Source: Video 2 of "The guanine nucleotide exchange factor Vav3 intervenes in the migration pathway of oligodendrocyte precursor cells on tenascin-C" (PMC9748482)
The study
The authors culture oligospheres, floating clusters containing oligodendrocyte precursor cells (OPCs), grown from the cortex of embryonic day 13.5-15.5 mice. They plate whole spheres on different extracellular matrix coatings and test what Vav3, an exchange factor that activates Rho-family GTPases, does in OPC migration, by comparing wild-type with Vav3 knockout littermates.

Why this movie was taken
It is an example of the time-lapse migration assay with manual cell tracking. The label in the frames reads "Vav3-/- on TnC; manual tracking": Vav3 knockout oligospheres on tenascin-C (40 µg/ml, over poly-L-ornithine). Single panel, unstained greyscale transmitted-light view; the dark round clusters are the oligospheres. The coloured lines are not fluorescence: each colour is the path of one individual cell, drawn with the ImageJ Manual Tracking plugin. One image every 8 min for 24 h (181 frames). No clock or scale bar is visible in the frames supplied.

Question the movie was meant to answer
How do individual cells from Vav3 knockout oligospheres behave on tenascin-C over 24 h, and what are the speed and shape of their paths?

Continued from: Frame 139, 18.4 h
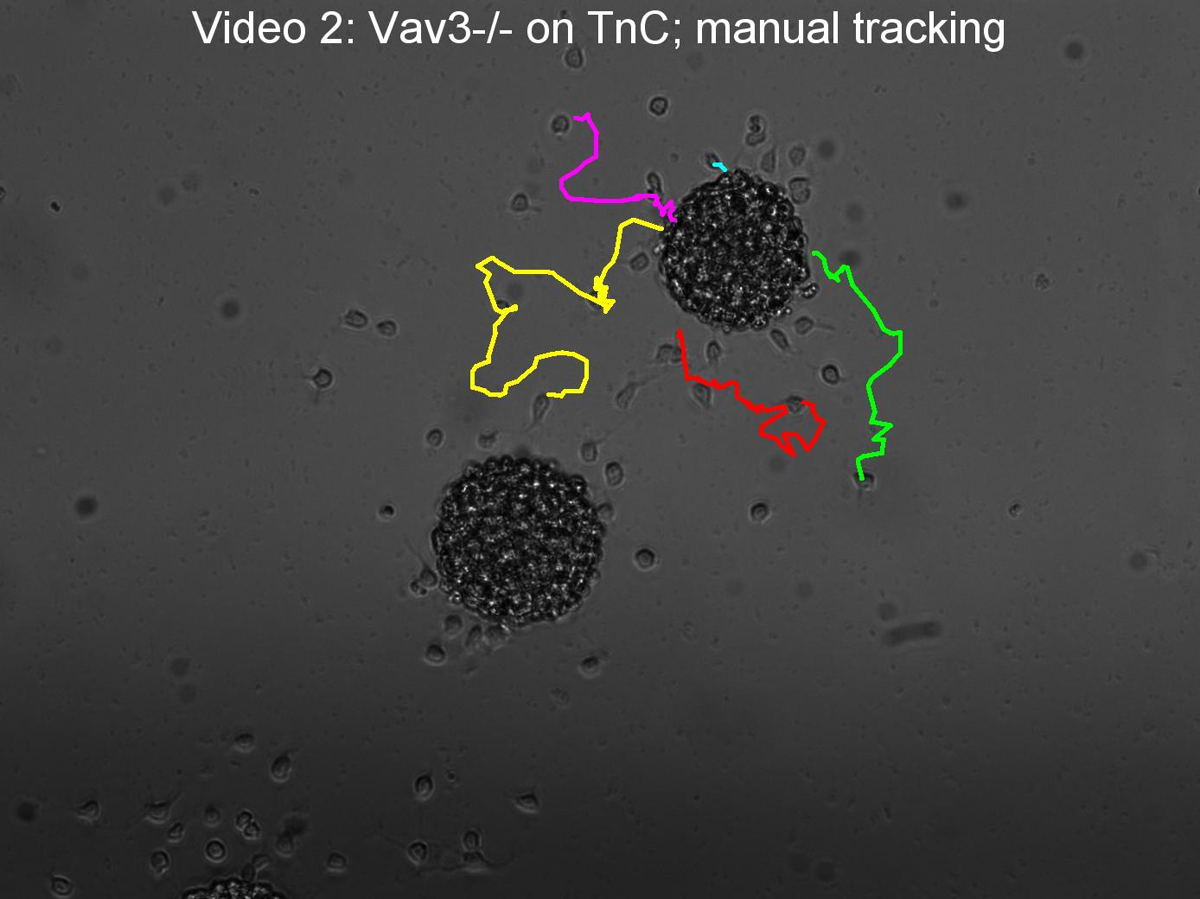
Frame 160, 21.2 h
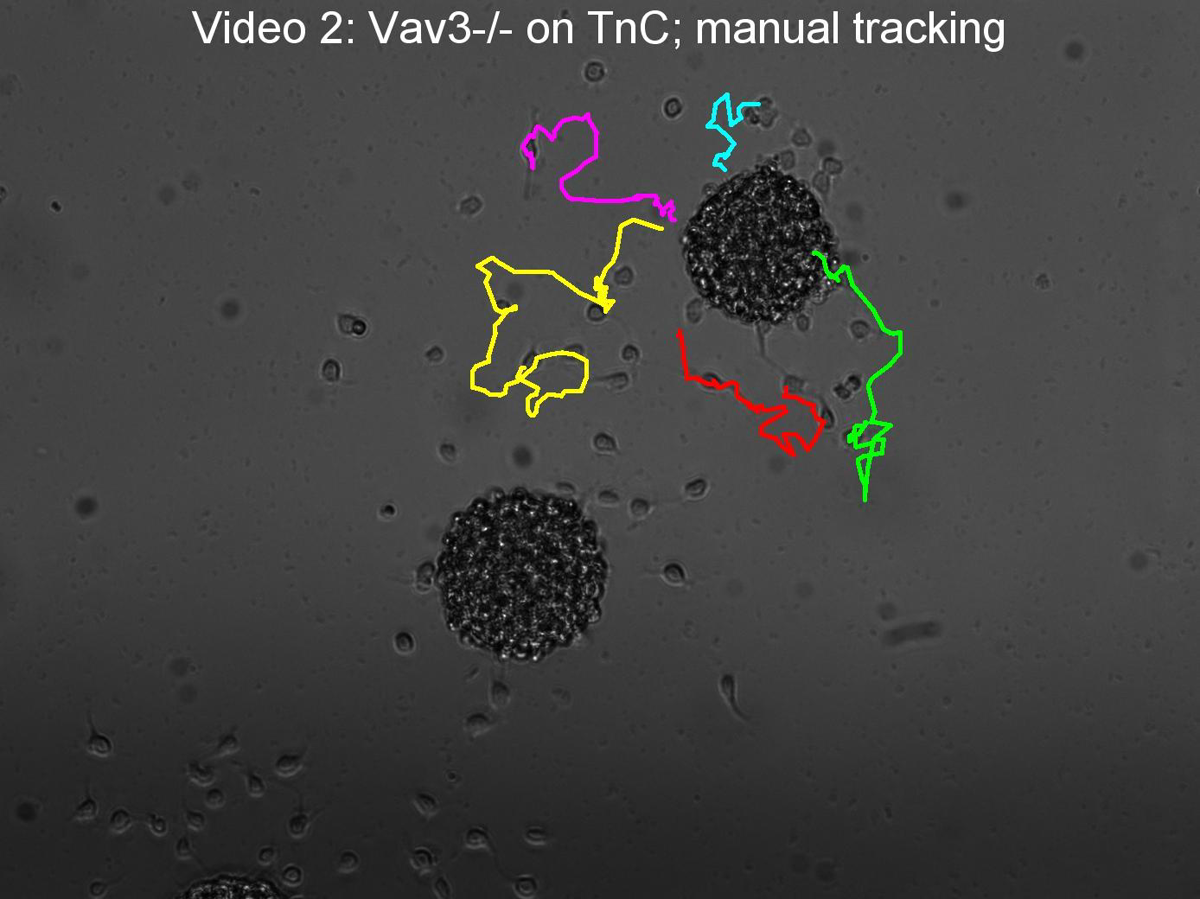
The longest outward run now proves temporary: the fourth cell advances slightly until about 18.9 h, reverses by 19.3 h, then zigzags within a small area, back over ground it had already crossed. The Vav3-deficient cells thus still move, but their path length grows faster than their distance from the sphere. The first curls back across its own path and the second barely moves.

The fifth cell, now free, goes outward by nearly half a sphere diameter until about 20.3 h, then turns back and sideways beside its sphere. The third inches outward in short zigzags although it becomes a spindle with long, thin processes, so elongation alone does not ensure fast travel. Opposing processes may be pulling against each other.

Division and probable death continue among the freed cells. A cell between the second and fourth tracked cells rounds up by 21.1 h and is two bodies at 21.2 h; another divides near the edge sphere at 18.4-18.7 h. Outside the larger sphere a cell contracts into a dark, compact body at 20.4 h and does not divide, so it is probably dying. Local crowding therefore reflects division as well as arrival.

Both spheres shift by up to a fifth of a diameter, the larger one away from the smaller. The smaller sphere's earlier pause was therefore temporary, and any balance of traction around its rim did not last.

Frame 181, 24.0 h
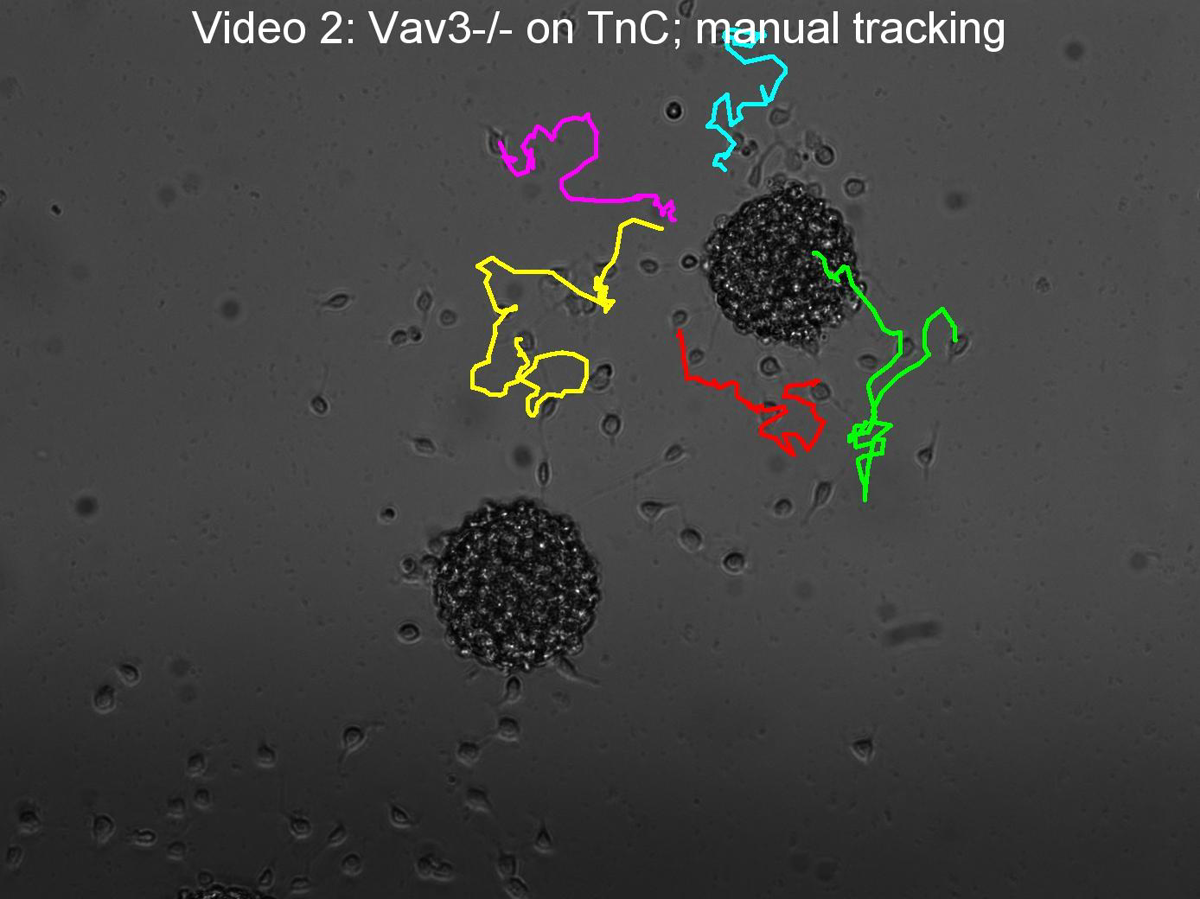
Vav3-deficient cells stay motile to the end of the 24 h, but repeated turning keeps their net displacement small. The fourth cell leaves its zigzag after about 21.5 h and runs back almost parallel to its outward path, covering roughly a sphere diameter by 23.5 h, then hooks round beside the smaller sphere. The fifth moves outward again by nearly half a diameter, but turns sideways by about 23 h. The first, second and third advance only in short steps, the second after hours of near-stalling.

A freed cell outside the larger sphere rounds up at 22.1 h and is two bodies at 22.4 h, while one near the top of the smaller sphere becomes a dark, still sphere from 22.8 h, probably dying. The halo therefore grows by division as well as emigration.

All five tracked cells finish within about 1.3 sphere diameters of where they started, after paths roughly two to five times longer. New spindle cells and one very long process confirm that polarity still forms. Turning probably means that no protrusion stays dominant, but this movie does not show that to be a defect: wild-type cells filmed on the same coating also bend and loop. The spheres remain round, and the smaller shifts about a fifth of a diameter, so its cohesion still exceeds its spreading.

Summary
OPC-containing spheres balance cell-cell cohesion against traction on the matrix. A cell escapes when its actin-driven protrusion, promoted by Rac-type GTPases, grips well enough to break its contacts. On tenascin-C, which restrains OPC migration in other work [PMC8965512], that grip is probably short-lived.

At 0 h the Vav3-deficient cells were packed in round spheres. The first broke away by 2.5-3.1 h, but several early leavers fell back against their sphere by 3.3-5.3 h. The first tracked cell left the smaller sphere around 4.5 h. Emigration was general by about 9 h, and a loose halo of single cells surrounded the spheres by 12-18 h. Freed cells alternated stalls with runs and usually turned after a run. The fourth tracked cell ran more than a sphere diameter out after 15.3 h, reversed near 19.3 h and ran back after 21.5 h. From 10.7 h some freed cells divided and a few shrank and probably died. By 24 h many cells carried processes, yet the spheres remained round. Loss of Vav3 therefore left protrusion, detachment, crawling and division possible; direction was not lasting, but that alone does not mark a defect.

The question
The movie answers this partly. Knockout cells leave individually, at different times, and move in bursts. The fastest hour-long runs cover a little over half a sphere diameter; averages including stalls are roughly 0.2-0.4 diameter per hour. Paths are bent, zigzag or looped, and all five tracked cells end within about 1.3 diameters of their starts after travelling two to five times farther. The paths at 12.3, 18.4 and 24.0 h show this best.

The paper's wild-type movie on tenascin-C (Video 1) is a partial control. Its spheres also stay round, and its five tracked cells also bend and loop, with paths about 1.4-4.8 times their net displacement. They look slower, roughly 0.1-0.3 of the same diameter per hour if the frame interval is equal. Turning is thus not special to the knockout, which if anything looks faster here. With five hand-picked cells per genotype from one sphere each, this is only a hint. Absolute speed needs a scale.

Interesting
Whole spheres travel. The larger ends nearly a diameter from its start while settled debris stays put; the smaller reverses course, and a wild-type sphere also wanders. I am confident of the movement, less so that uneven traction drives it rather than weak attachment with flow. Traction-force imaging, with myosin or integrin inhibition, would test this.

Freed cells divide and probably die. At least five clear divisions appear between 10.8 and 22.4 h, at 10.8, 18.4, 18.4-18.7, 21.2 and 22.4 h. I am confident of these; death is inferred from dark, shrunken, still or fragmenting cells. Cell counts around a sphere therefore mix migration with turnover. EdU and cleaved-caspase staining would separate them.

Freed cells change shape. Most were rounded at 12.3 h, but many carried processes by 24.0 h; wild-type cells on tenascin-C also gain processes, so Vav3 loss need not be the cause. Adhesion may strengthen as cells deposit their own matrix, or cells may be maturing. Differentiation markers and plating on cell-conditioned tenascin-C would help.

The edge sphere sheds earlier and more heavily: cells fringe it at 6.1 h, when the whole spheres have released very few. It may have attached sooner or contain more migratory cells. Confidence is moderate for the difference, low for the cause, with three spheres and one partly hidden. Many spheres could be scored for attachment time and then stained for cell identity and cadherins.

